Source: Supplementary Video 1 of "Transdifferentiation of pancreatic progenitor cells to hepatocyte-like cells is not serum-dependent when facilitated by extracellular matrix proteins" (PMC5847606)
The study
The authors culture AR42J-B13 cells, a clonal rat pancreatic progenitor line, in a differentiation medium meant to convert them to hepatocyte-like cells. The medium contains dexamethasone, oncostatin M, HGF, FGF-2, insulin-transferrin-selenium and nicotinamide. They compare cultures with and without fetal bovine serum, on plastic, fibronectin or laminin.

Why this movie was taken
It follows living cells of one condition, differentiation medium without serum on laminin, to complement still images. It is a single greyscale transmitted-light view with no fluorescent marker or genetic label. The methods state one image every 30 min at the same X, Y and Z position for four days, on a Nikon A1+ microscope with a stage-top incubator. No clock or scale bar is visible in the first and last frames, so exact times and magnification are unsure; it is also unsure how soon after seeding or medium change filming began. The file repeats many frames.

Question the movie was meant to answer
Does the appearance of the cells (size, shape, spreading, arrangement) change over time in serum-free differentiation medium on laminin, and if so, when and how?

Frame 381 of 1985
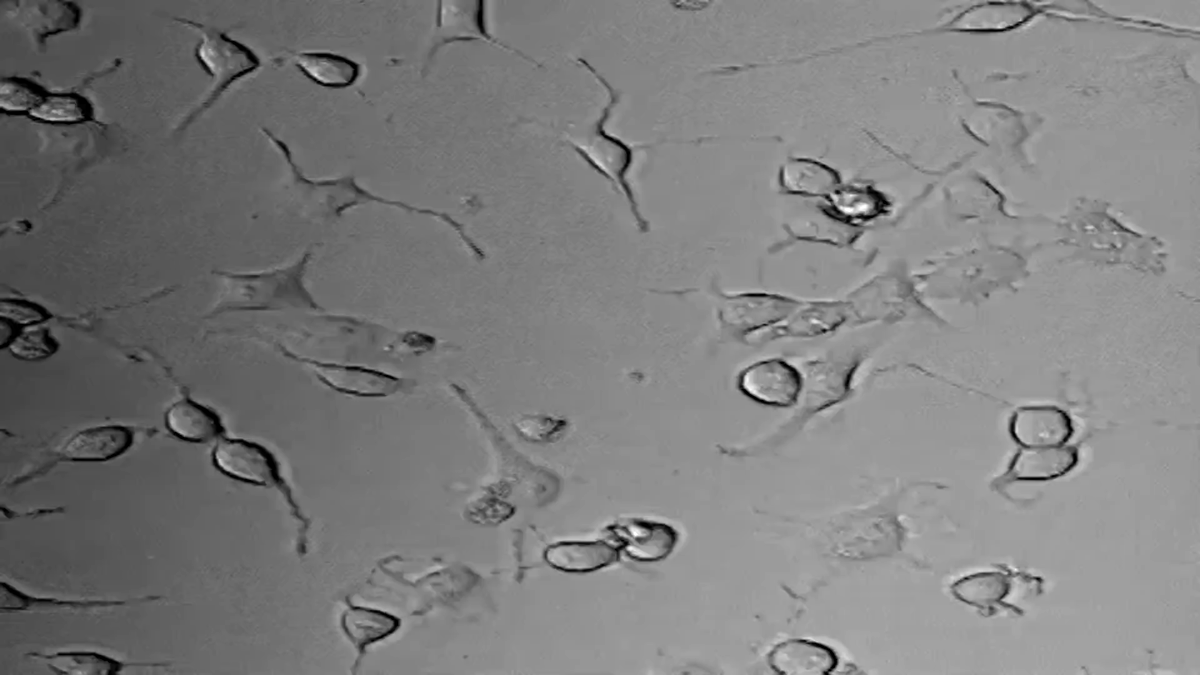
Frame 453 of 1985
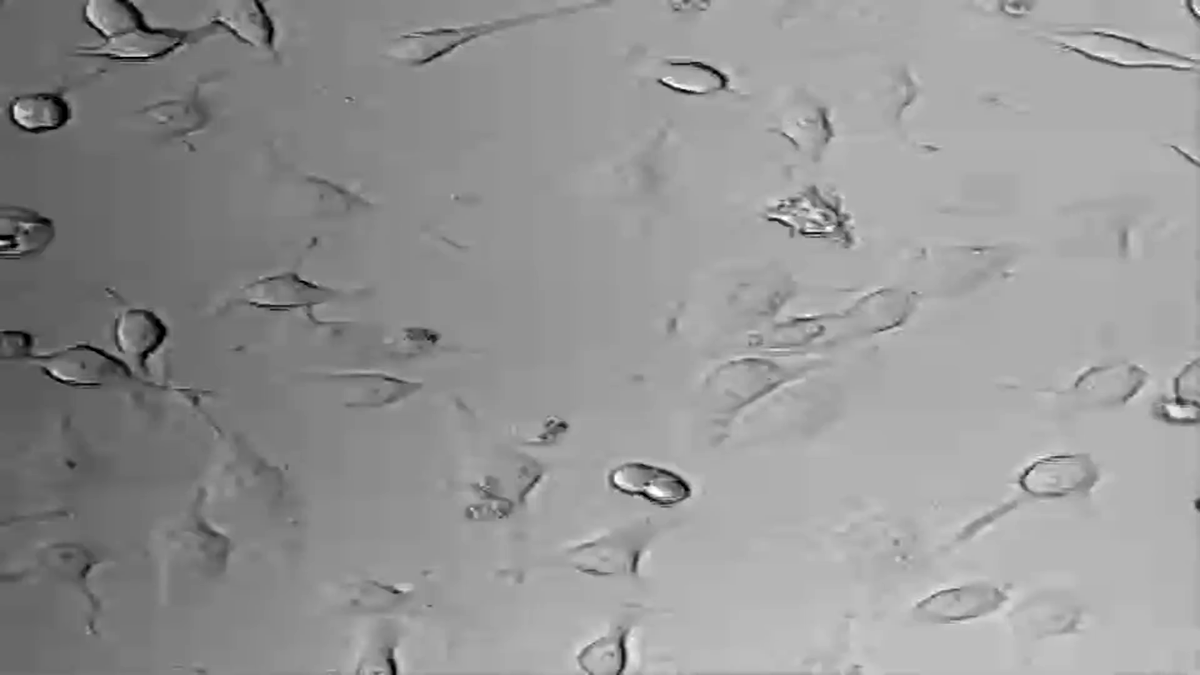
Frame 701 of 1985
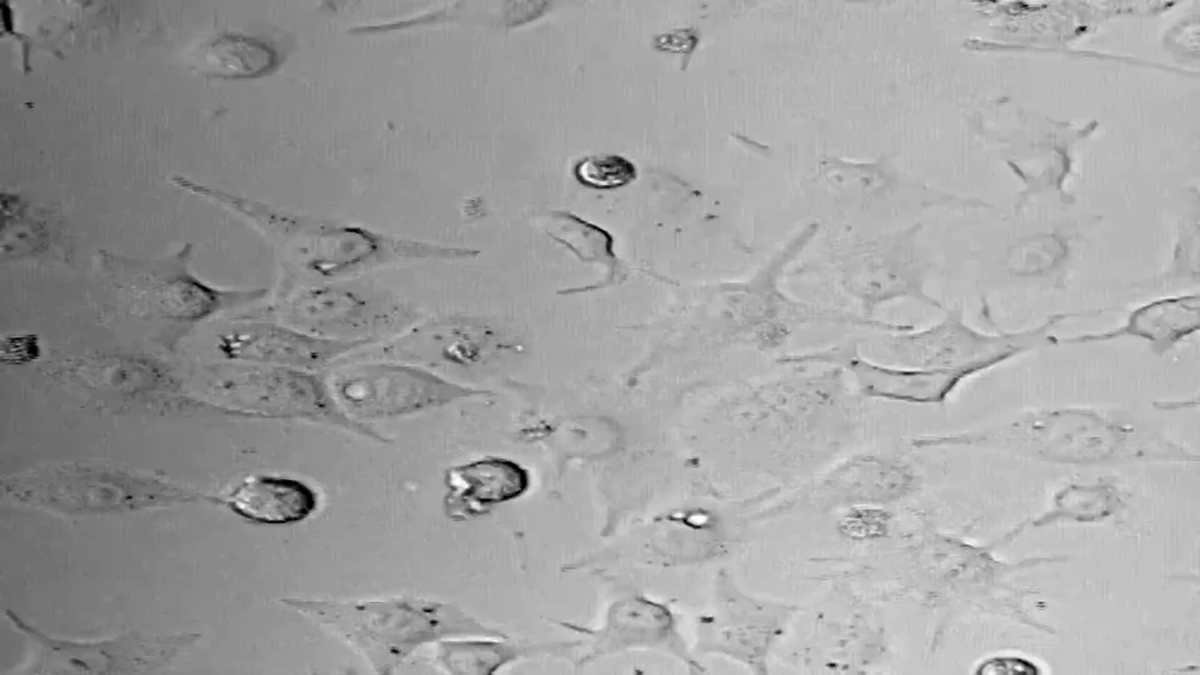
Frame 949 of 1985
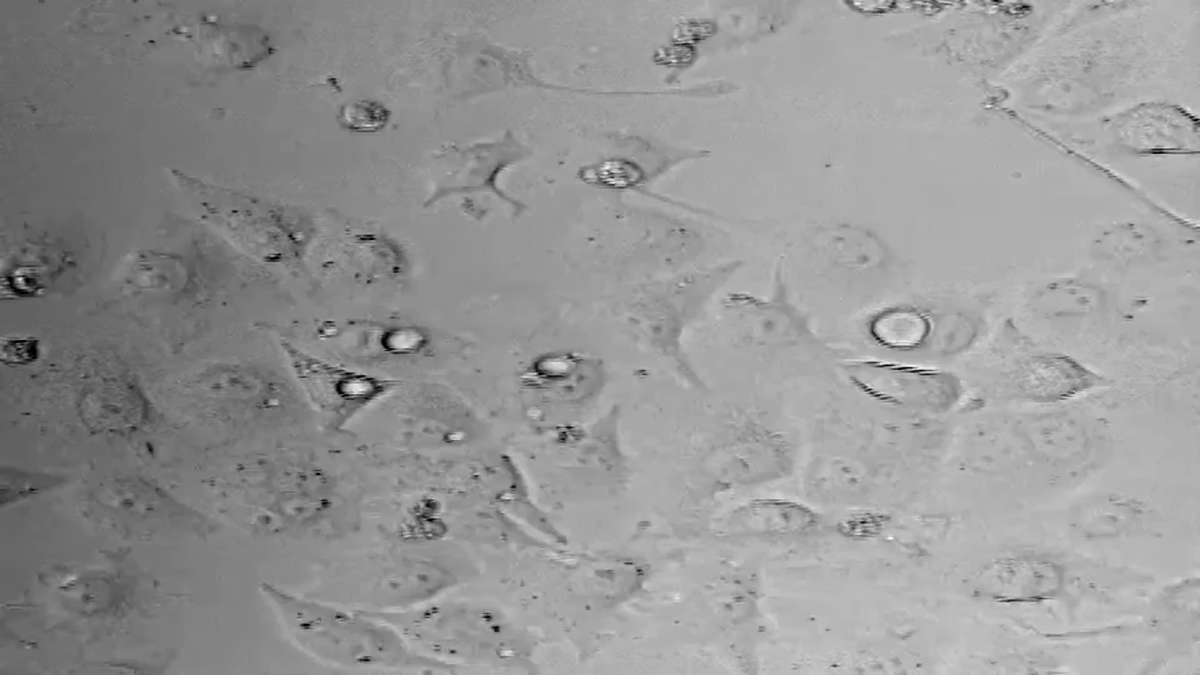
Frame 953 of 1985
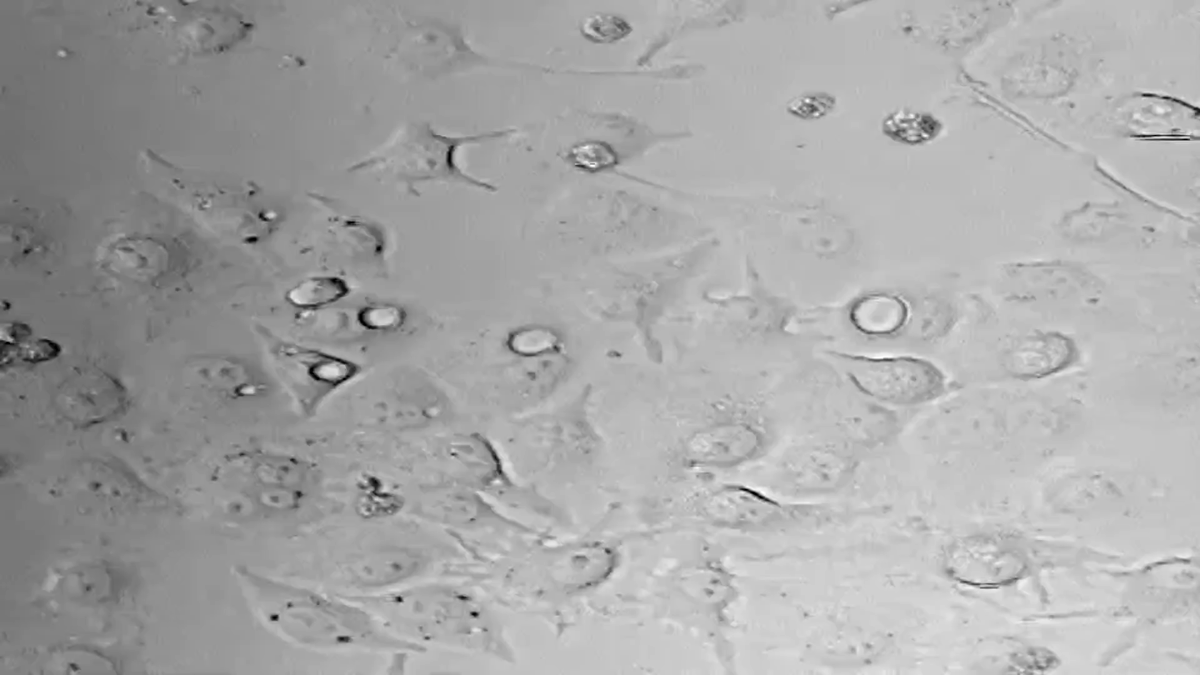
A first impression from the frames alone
One corpse-like body seems to persist undegraded for about 90 h and is carried through a host division. Seen: a granular body forms where clumped round cells turn coarse (frames 171-227). It sits on a spindle cell (567-681), stays with that cell as it rounds (701), and lies with one of the two cells that follow (737). A body with a similar dark knob and lobed base can then be followed in nearly the same place to frame 1985. Established: engulfed apoptotic bodies are usually degraded within hours to about a day. Inference: B13 cells may tether or engulf corpses without clearing them, through failed phagosome maturation or surface sticking without uptake. The notes describe corpses piecemeal and do not link these as one object. Blurred frames (397-511) and the field jump at 953 leave some doubt about continuity.

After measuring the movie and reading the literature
Dead-cell lump rides a cell through two divisions
One lump of apparent dead-cell debris stayed attached to one line of living cells through two cell divisions and could probably still be recognised about 88 hours later, more likely stuck to the outside than swallowed and left undigested.

What cannot be tested comes first. Whether the body is inside or outside the cell needs optical sections or a membrane or acid-sensitive dye, and this single unlabelled movie has neither. What follows concerns one body on one host line.

The body is real. Two coarse round bodies at frames 161-169 become a granular lump that touches one cell, lies free at 221-233, and is met by a second cell at 241. It keeps a dark knob on a lobed base at that cell's side for about 23 h. The host divides at 701-737 and one daughter keeps the lump. The first reader missed that the carrying cell divides again at 1093-1161, about 20 h later, and again one daughter keeps it. So it was carried through two of two divisions. At the next rounding, 1345-1377, it ends up beside the cell and stays by the nest, partly hidden after 1833. At 30 min per image this spans about 88 h.

Continuity is good, not perfect. The field jumps at 953, and image matching across it does not discriminate (0.59 against 0.58). The automatic track drifted around the second division, so later identity rests on viewing frames in sequence. I put single identity at about 95% to 949, 85% to 1821 and 75% to the end.

The claim of failed digestion is weaker. Long persistence is ordinary here: 4 of 8 dark or granular bodies chosen at 493 were still recognisable 23 h later, one of which began as a dead cell on bare substrate. At the two divisions 81% and 79% of the lump lay outside the fitted cell rim. With the free phase before and the separation after, this favours sticking to the surface, at about 72%. Against it, a thin outline continuous with the host seems to surround one lobe at 705-709, so partial wrapping or a bulging phagosome, later expelled, keeps about 18%. Measured area fell by half from 285 to 949, but the threshold changed with background, so "undegraded" is not shown.

The paper uses the video only for morphology. Text passages, Figures 1, 2, 6 and 7 and both supplement pages do not treat it. The nearest opened paper shows astrocytes storing engulfed corpses for at least three days; another shows dividing macrophage-like cells passing ingested cargo to daughters. What is new is one example, in another cell line, of an apparently external body carried through two divisions. Confocal sections with membrane dye and pH-sensitive labelled corpses would decide it.

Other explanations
1) Engulfed or partly wrapped but undigested corpse, later expelled (about 18%). For: continuous outline at 705-709, long stay over the spread cell, slow digestion known in astrocytes. Against: 81% and 79% outside the rim, free before, separate after.

2) Substitution by another body (about 15% by 1821, 25% by 1985; independent of the inside/outside question). For: match across the jump not discriminating and extra 20 px move; late crowding. Against: same two-lobed shape, same neighbours.

3) Debris fixed to laminin, merely overlapped (about 5%). Against: it moves with the host at 701-741 and 1073-1137.

4) Compression or repeated-frame artefact (below 2%). Sharp frames flank each blurred one.

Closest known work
Nearest: PMC3312890 (opened in passages). Cultured astrocytes gather, bind and engulf dead cells and store them undegraded for at least 3 days; many were only attached at day 1. Same: long-lived corpses on non-professional phagocytes in time-lapse. Differs: internalisation shown by confocal and TEM; no carriage through division in passages read.

PMC2535564 (opened in passages): ingested yeast or beads pass to one or both daughters of dividing macrophage-like cells. Same: cargo carried to one daughter. Differs: ingested cargo, phagocyte line.

PMC3485219 (opened in passages): slower maturation of phagosomes holding senescent red cells in a non-professional line; shorter times, internalised.

PMC4669715, PMC4669813 (not opened, search abstracts only): tethering in apoptotic-cell binding.

Left as new: one unlabelled example, in AR42J-B13 cells, of an apparently external body carried through two successive divisions. Searches found no B13 corpse-handling paper, which is a limited search.

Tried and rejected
Template match across 949/953: failed for the tracked body (0.59 against 0.58), though it found a corpse lying on a cell (0.81) and a vacuole (0.89). Free corpse B matched at 0.84 without a jump and was not found after it. No-jump controls failed or were weak for the other corpses, so no loss count is claimed.

Reading the jump as a medium-change wash: plausible, not proven.

Automatic tracking after 957 drifted and was dropped. Size loss (4156 to 1915 px) is confounded; the frame-985 value (1310 px) was mis-seeded and discarded.

Rim fit at 1361: failed, not used. In the eight-body montage fixed windows lose A after 949 and reach the field edge for G, so persistence is counted only to 949. B and D are not recognisable at 985, which goes against persistence as a universal rule; 4 of 8 were already gone by 949.

